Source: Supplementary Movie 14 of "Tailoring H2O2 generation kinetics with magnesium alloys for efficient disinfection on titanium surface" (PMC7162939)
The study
The authors join titanium (Ti) to magnesium (Mg) alloys, a pairing intended to generate hydrogen peroxide at the Ti surface as the Mg degrades. They test these metal systems on E. coli and on transgenic zebrafish embryos, looking at survival, development and organ function.

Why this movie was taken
It belongs to a set of four heart movies (11 to 14) covering an untreated control and embryos exposed to Ti-Mg-3wt%Zn, Ti-Mg or Ti-Mg-3wt%Ca. By the listed order this is Ti-Mg-3wt%Ca; no label in the frames confirms it. It shows the heart of a Tg(cmlc2:EGFP) embryo at 72 hpf, with EGFP (green) marking cardiac tissue. By the methods, embryos were placed with the metal at 6 hpf for 2 h in embryo water and examined later. Single fluorescence view on a dark background, 320 by 240 pixels. The 131 frames include repeats (about 83 distinct). Frame interval, scale and orientation are not stated; no clock or scale bar is evident.

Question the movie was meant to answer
What do the form and beating of the heart look like in an embryo that had this treatment?

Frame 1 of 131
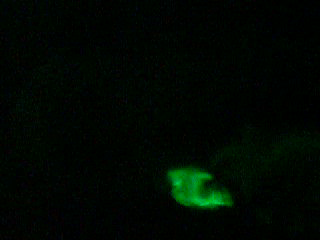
The heart of a 72 hpf zebrafish embryo is the subject, seen through its muscle: the cmlc2 promoter drives EGFP in cardiomyocytes of both chambers, while blood, endocardium and pericardium stay unlabelled. Normally at this age, pacemaker cells at the venous inflow start each beat (PMC3473062). Excitation crosses the thin-walled atrium, pauses at the atrioventricular canal, then sweeps the thicker ventricle, which ejects blood into the outflow tract.

The embryo met the metal, probably Ti-Mg-3wt%Ca, for only 2 h from 6 hpf, during gastrulation, when heart precursors exist but no heart does. Peroxide, released ions or raised pH could have disturbed those precursors, so the movie tests for lasting defects in chamber formation, looping or rhythm rather than an immediate effect on beating.

Here the myocardium has formed one compact, strongly labelled organ, so cardiomyocytes differentiated and express the reporter. It bends around a dark notch, with a broad portion joined to a tapering arm. The notch could be the fold of a looped heart, or part of an unlabelled lumen whose near wall is too thin or out of focus to see. The faint glow of the yolk begins just beyond the tapering arm. The atrium normally lies on this posterior, inflow side and the ventricle toward the head, so the arm is probably the atrium and the broad portion the ventricle. The beat must test this, and one frame cannot reveal its phase.

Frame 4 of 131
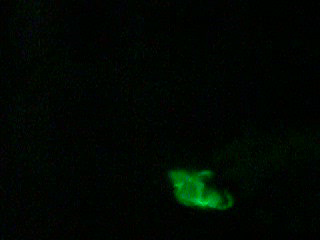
The heart is beating, and its two chambers work in opposite phases: the broad one contracts while the tapering one relaxes and fills. The broad chamber's centre is darkest at the start of the interval and then brightens, its domed margin flattens and its outer side draws in, as expected if shortening muscle brings the walls together around unlabelled blood. Atrioventricular delay would produce this alternation, although the order of contraction still has to be seen.

The tapering chamber's pointed end rounds out early, then a dark space widens inside a thin rim of labelled muscle. Blood carries no EGFP, so this is most simply a lumen opening as blood stretches the wall, although movement through focus could add to it. The taper was therefore probably this chamber's contracted shape, not a fixed deformity.

A short labelled knob also rises over the notch, on the yolk side of the heart. It could be a fold of the broad chamber exposed by contraction, or the upper wall of the filling chamber. The notch persists throughout, which by itself does not show whether it is a fold or part of a lumen with a faint wall.

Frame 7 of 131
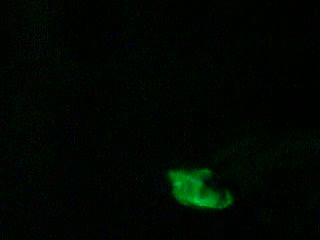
The tapering chamber seems to pass its fullest point and begin to contract. Its dark interior first widens further, then narrows by the end of the interval as labelled muscle spreads into it and the rim thickens and loses its even curve. Cardiomyocytes shortening around a lumen would thicken the wall and squeeze the space this way, though a tilt of the chamber could mimic part of it. The wall facing the notch is too faint to trace, probably thin or out of focus, so the lumen's true size is uncertain.

Meanwhile the broad chamber stays small. Its outer wall moves outward, toward the head, but its wall beside the notch moves the same way by a similar amount, so the chamber shifts without visibly widening, and its centre stays filled with label. The filling chamber may be pushing it, or the whole heart may be rotating. The knob over the notch also stays raised. The broad chamber is therefore not yet visibly receiving blood, so if it is the ventricle, its filling must wait for the contraction now starting in the probable atrium.

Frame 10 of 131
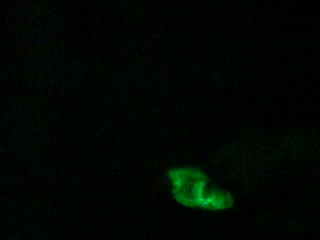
The tapering chamber finishes contracting and begins to relax, while the broad chamber fills. The tapering chamber first collapses to a dense point as its dark lumen and thin rim disappear, which closely reproduces the heart's starting shape, so I have probably now seen one full beat. Its tip then rounds out again.

Over the same interval the broad chamber's domed margin rises, its centre darkens and its wall beside the notch stands out as a distinct band, as expected if unlabelled blood opens a lumen between its walls. The knob over the notch sinks and is lost against the dome. One chamber emptying as the other expands strengthens my guess that the tapering chamber is the atrium and the broad one the ventricle. The bright junction between them is then probably the atrioventricular canal, where folded muscle overlaps. A shift in focus could still deepen the dark centre.

The notch-side muscle brightens here during apparent filling, so its brightness alone is a poor guide to contraction.

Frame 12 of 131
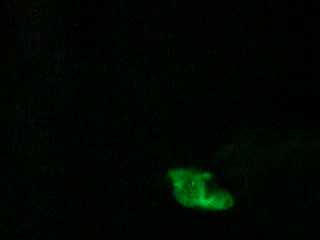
The broad chamber, my candidate ventricle, now begins to contract while the tapering one refills. Its dark centre has started to fill with labelled muscle and its domed margin is flattening, but both are well short of the contracted state seen in the previous beat, so this is early contraction. Its outer side moves inward at least as much as its notch side, and the chamber narrows by about 5%, as expected if shortening cardiomyocytes bring the walls together from both sides. Rotation or a shift in focus may still add to the change. Meanwhile the tapering chamber swells, and a small dark lumen opens near its tip.

This continues the alternation: one chamber emptied as the other filled, and now the roles reverse. Atrium-then-ventricle remains the better reading, but alternation alone cannot prove which chamber leads.

The labelled knob stands out again above the notch. It was present through the previous refilling and vanished only around the ventricle's fullest point, so it returns with the beat. It lies on the yolk side, away from the head, where the outflow tract normally runs, so the upper wall of the refilling atrium or a fold of ventricular wall are likelier than the outflow end.

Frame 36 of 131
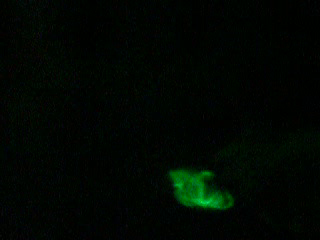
The heart keeps a steady coordinated rhythm, and its order of contraction fits the tapering chamber, nearest the yolk, being the atrium. It fills gradually until a thin rim of muscle surrounds a wide lumen, then collapses quickly to a point. As it empties, the broad chamber domes and its centre darkens. The broad chamber then contracts more gradually and stays small while the tapering one goes on refilling. Atrial contraction therefore seems to supply most of the ventricle's visible filling. This fits weak atrium mutants, in which loss of atrial contraction reduces flow through the ventricle (PMC5679653).

The knob recurs with every beat. It reappears as soon as the ventricle begins to draw in, keeps rising while the atrium fills and sinks as the atrium contracts. In the untreated control movie of this set, a long thin arc opens in the same place and bounds a dark space on its atrial side. The knob is thus probably part of the thin upper atrial wall, and the dark notch partly atrial lumen, though a fold remains possible. An outflow end is unlikely on this side.

Chamber shapes recur about every eleven frames, suggesting regular pacemaking and one ventricular beat per atrial beat in the cycles seen. Without a frame interval I cannot give a heart rate.

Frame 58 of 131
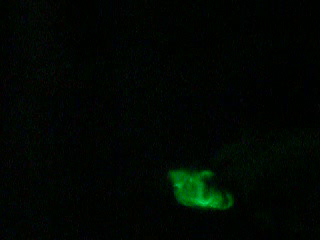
The heart keeps the same working state: about two cycles on, both chambers return to nearly the same size, shape and brightness at the matching phase. Neither shows progressive enlargement or a weaker squeeze. In the latest beat the atrium stretches to a thin rim around its lumen, empties quickly as the ventricle domes, then takes longer to refill while the ventricle contracts. The knob re-emerges as the ventricle begins to contract and keeps rising as the atrium refills, so its timing alone cannot say which chamber it belongs to. Its place on the yolk side still favours the atrial wall.

Such repeatability suggests that pacemaker firing, atrioventricular conduction and calcium cycling in the cardiomyocytes are stable here, with no sign of atrioventricular block in this beat. A brief irregularity could still be missed, because repeated frames leave only about seven distinct views per cycle.

Any effect of the early metal exposure has therefore not abolished two-chambered pumping. A milder change in rate, chamber size or looping would need the control heart for comparison, and pericardial swelling would not show in this muscle-only label.

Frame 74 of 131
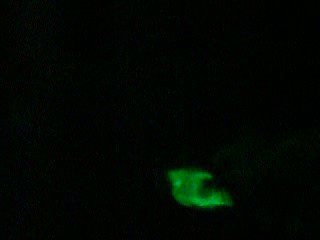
The heart keeps the same coordinated rhythm, and this beat again ends in atrial emptying. The rim around the atrial lumen thickens and loses its even curve, then the lumen vanishes and the chamber narrows to a point. It reached nearly the same shape eleven frames earlier, so beat length and atrial squeeze show no visible drift.

The atrium empties within one or two frames but spends most of the cycle refilling. Its shortening cardiomyocytes probably drive a quick pulse of blood into the ventricle, whose upper wall is now broadening into the knob. In the preceding beat, the ventricle was fullest just after the atrial collapse and had begun to draw in two frames later. That lag fits slow conduction through the atrioventricular canal, although filling and muscle activation also take time and repeated frames make the delay imprecise.

One ventricular contraction still follows the atrial one. Persistent pumping argues against severe conduction failure, but it does not show that the treatment had no effect.

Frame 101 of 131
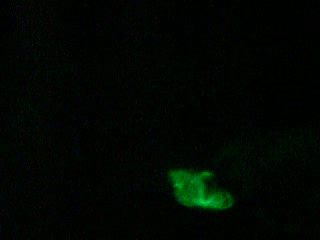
The heart holds the same working state after a little more than two further beats. The collapsed atrium and broadening ventricle recur almost exactly 23 frames after the previous frame, two beats at the established pace. Chamber size and reporter brightness are also unchanged, so pacemaking and contraction remain stable, with no visible dilation or fading squeeze.

The latest beat clarifies the handover between chambers. The atrium is already rounding out while the ventricle is at its fullest, its dome raised and its notch-side wall standing apart from a dark lumen. Atrial muscle therefore seems to relax before the ventricle visibly contracts. The ventricle then flattens and the knob re-emerges as the atrium continues to fill.

That refill probably comes mainly from the veins. However, atrioventricular valve leaflets are still maturing at this age in zebrafish, and with unlabelled blood I cannot exclude some backflow from the contracting ventricle. Normal-looking wall motion therefore does not establish efficient forward flow.

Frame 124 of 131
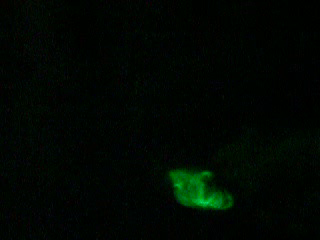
The heart continues unchanged: about two beats on, the atrium is again part-filled and the ventricle is again drawing in with the knob exposed. No change in timing or in the depth of either chamber's squeeze has accumulated in the sampled beats.

This interval shows how unevenly the ventricle fills and empties. It swells within one or two distinct views as the atrium collapses, draws in over about three, then stays small for the rest of the cycle while the atrial lumen widens behind its thin rim. At the present frame its contraction is little more than half done. While it stays small, its outer and notch-side walls drift together toward the head, so the chamber is displaced rather than widened, perhaps by the filling atrium. Staying small need not mean prolonged contraction. The ventricular muscle may already have relaxed, with venous pressure too low to open a stiffer wall until the atrium pushes blood in. Wall outlines alone cannot separate relaxed but unfilled muscle from muscle still under tension; calcium imaging or blood-flow tracking could.

The treated heart therefore retains coordinated pumping, but the movie cannot show whether its output matches the control's.

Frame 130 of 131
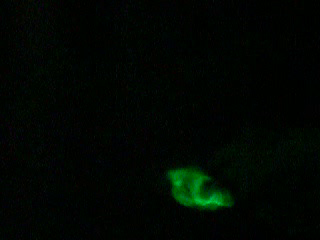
The heart completes one more atrial filling and emptying, and the order of wall movements again points to the atrium loading the ventricle. The ventricle first finishes contracting as the atrium stretches until a thin muscle rim surrounds a wide lumen and the knob arches highest over the notch. The rim then thickens and the lumen narrows while the ventricle is still small. Only afterwards, as the atrium shrinks to a blunt taper and the knob sinks to a low shoulder, does the ventricle dome upward and open a dark interior beside its notch-side wall.

Atrial shortening therefore begins before visible ventricular expansion, as expected if atrial pressure pushes blood through the atrioventricular canal. This fits my suggestion that the ventricle was relaxed but underfilled, although its muscle could equally have finished relaxing just then. The rim curling up toward the knob at full atrial filling, and the knob falling as the atrium empties, fit both being walls of one thin atrium.

The movie ends with coordinated two-chambered beating intact after this early exposure, probably to Ti-Mg-3wt%Ca. Heart rate, stroke volume and subtle changes in shape still need timing, scale and the control heart.

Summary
The two labelled chambers beat as a coupled pump, with an atrium-to-ventricle order that wall movements and position support: the tapering chamber lies against the yolk, on the inflow side, and the broad one toward the head. The atrium starts collapsed (frame 1), fills behind a thin muscle rim (frames 4 to 7) and collapses again at frame 8. Meanwhile the ventricle contracts (frames 2 to 4), stays small, then domes and opens a dark lumen (frames 8 to 10). Its next contraction starts by frame 12 and is essentially complete by frame 15.

The atrium is seen collapsed about thirteen times, counting the first frame and frame 130. From frame 8 on, collapses recur about every eleven frames, or 6.9 distinct views, with a drift of only about 1% and no dropout or weakening. The first interval looks shorter (seven frames) because one view is missing after frame 1 and fewer frames are repeated; the other three movies of the set have the same gap, so it is not an early beat. All four also dim by about 15% after frame 3, so that is not loss of reporter. Known pacemaker and atrioventricular conduction mechanisms would explain the order, but only muscle movement is visible.

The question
The movie answers it partly. After this exposure, probably to Ti-Mg-3wt%Ca, the embryo has a heart with two reporter-positive, alternately contracting chambers (frames 1, 10 and 36). Its beat is regular, with atrial emptying followed by ventricular contraction (frames 7 to 15 and 119 to 130). I see no sustained block, arrest or progressive dilation.

Against the untreated control of the same set, the heart has a similar overall extent, and each beat takes 6.9 distinct views instead of 6.6, a difference of about 4% if the recording rates match. The control heart looks more compact, with a closed muscle ring where this one shows an open notch, but a small difference in viewing angle could do that. With one embryo each and no stated interval or scale, this establishes neither harm nor normality. Output is unknown because blood is unlabelled, and pericardial swelling would not show.

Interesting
First, the ventricle stays small through most atrial filling and expands only when the atrium empties (frames 124 to 130). Ventricular filling may depend largely on atrial contraction, which fits the reduced ventricular flow of weak atrium mutants (PMC5679653), or relaxation may be slow. I am confident of the timing, not the cause. Calcium imaging with blood-cell tracking, in treated and control embryos, would separate these.

Second, a labelled knob on the yolk side reappears as the ventricle starts to draw in, rises until the atrium is full and sinks as the atrium contracts (frames 10 to 16 and 124 to 130). In the control a thin arc in the same place bounds a dark space, so the knob is probably upper atrial wall and the notch partly atrial lumen; a ventricular fold remains possible and an outflow end unlikely. Volumetric imaging with an atrial myosin marker would test this.

Third, the ventricle's outer wall draws in more than its notch-side wall during contraction (frames 10 to 13), then both drift together toward the head while the atrium fills (frames 4 to 7). The drift is probably the filling atrium displacing a small ventricle, but rotation could mimic it in a single view. Light-sheet tracking of cardiomyocyte nuclei would separate displacement from local shortening.

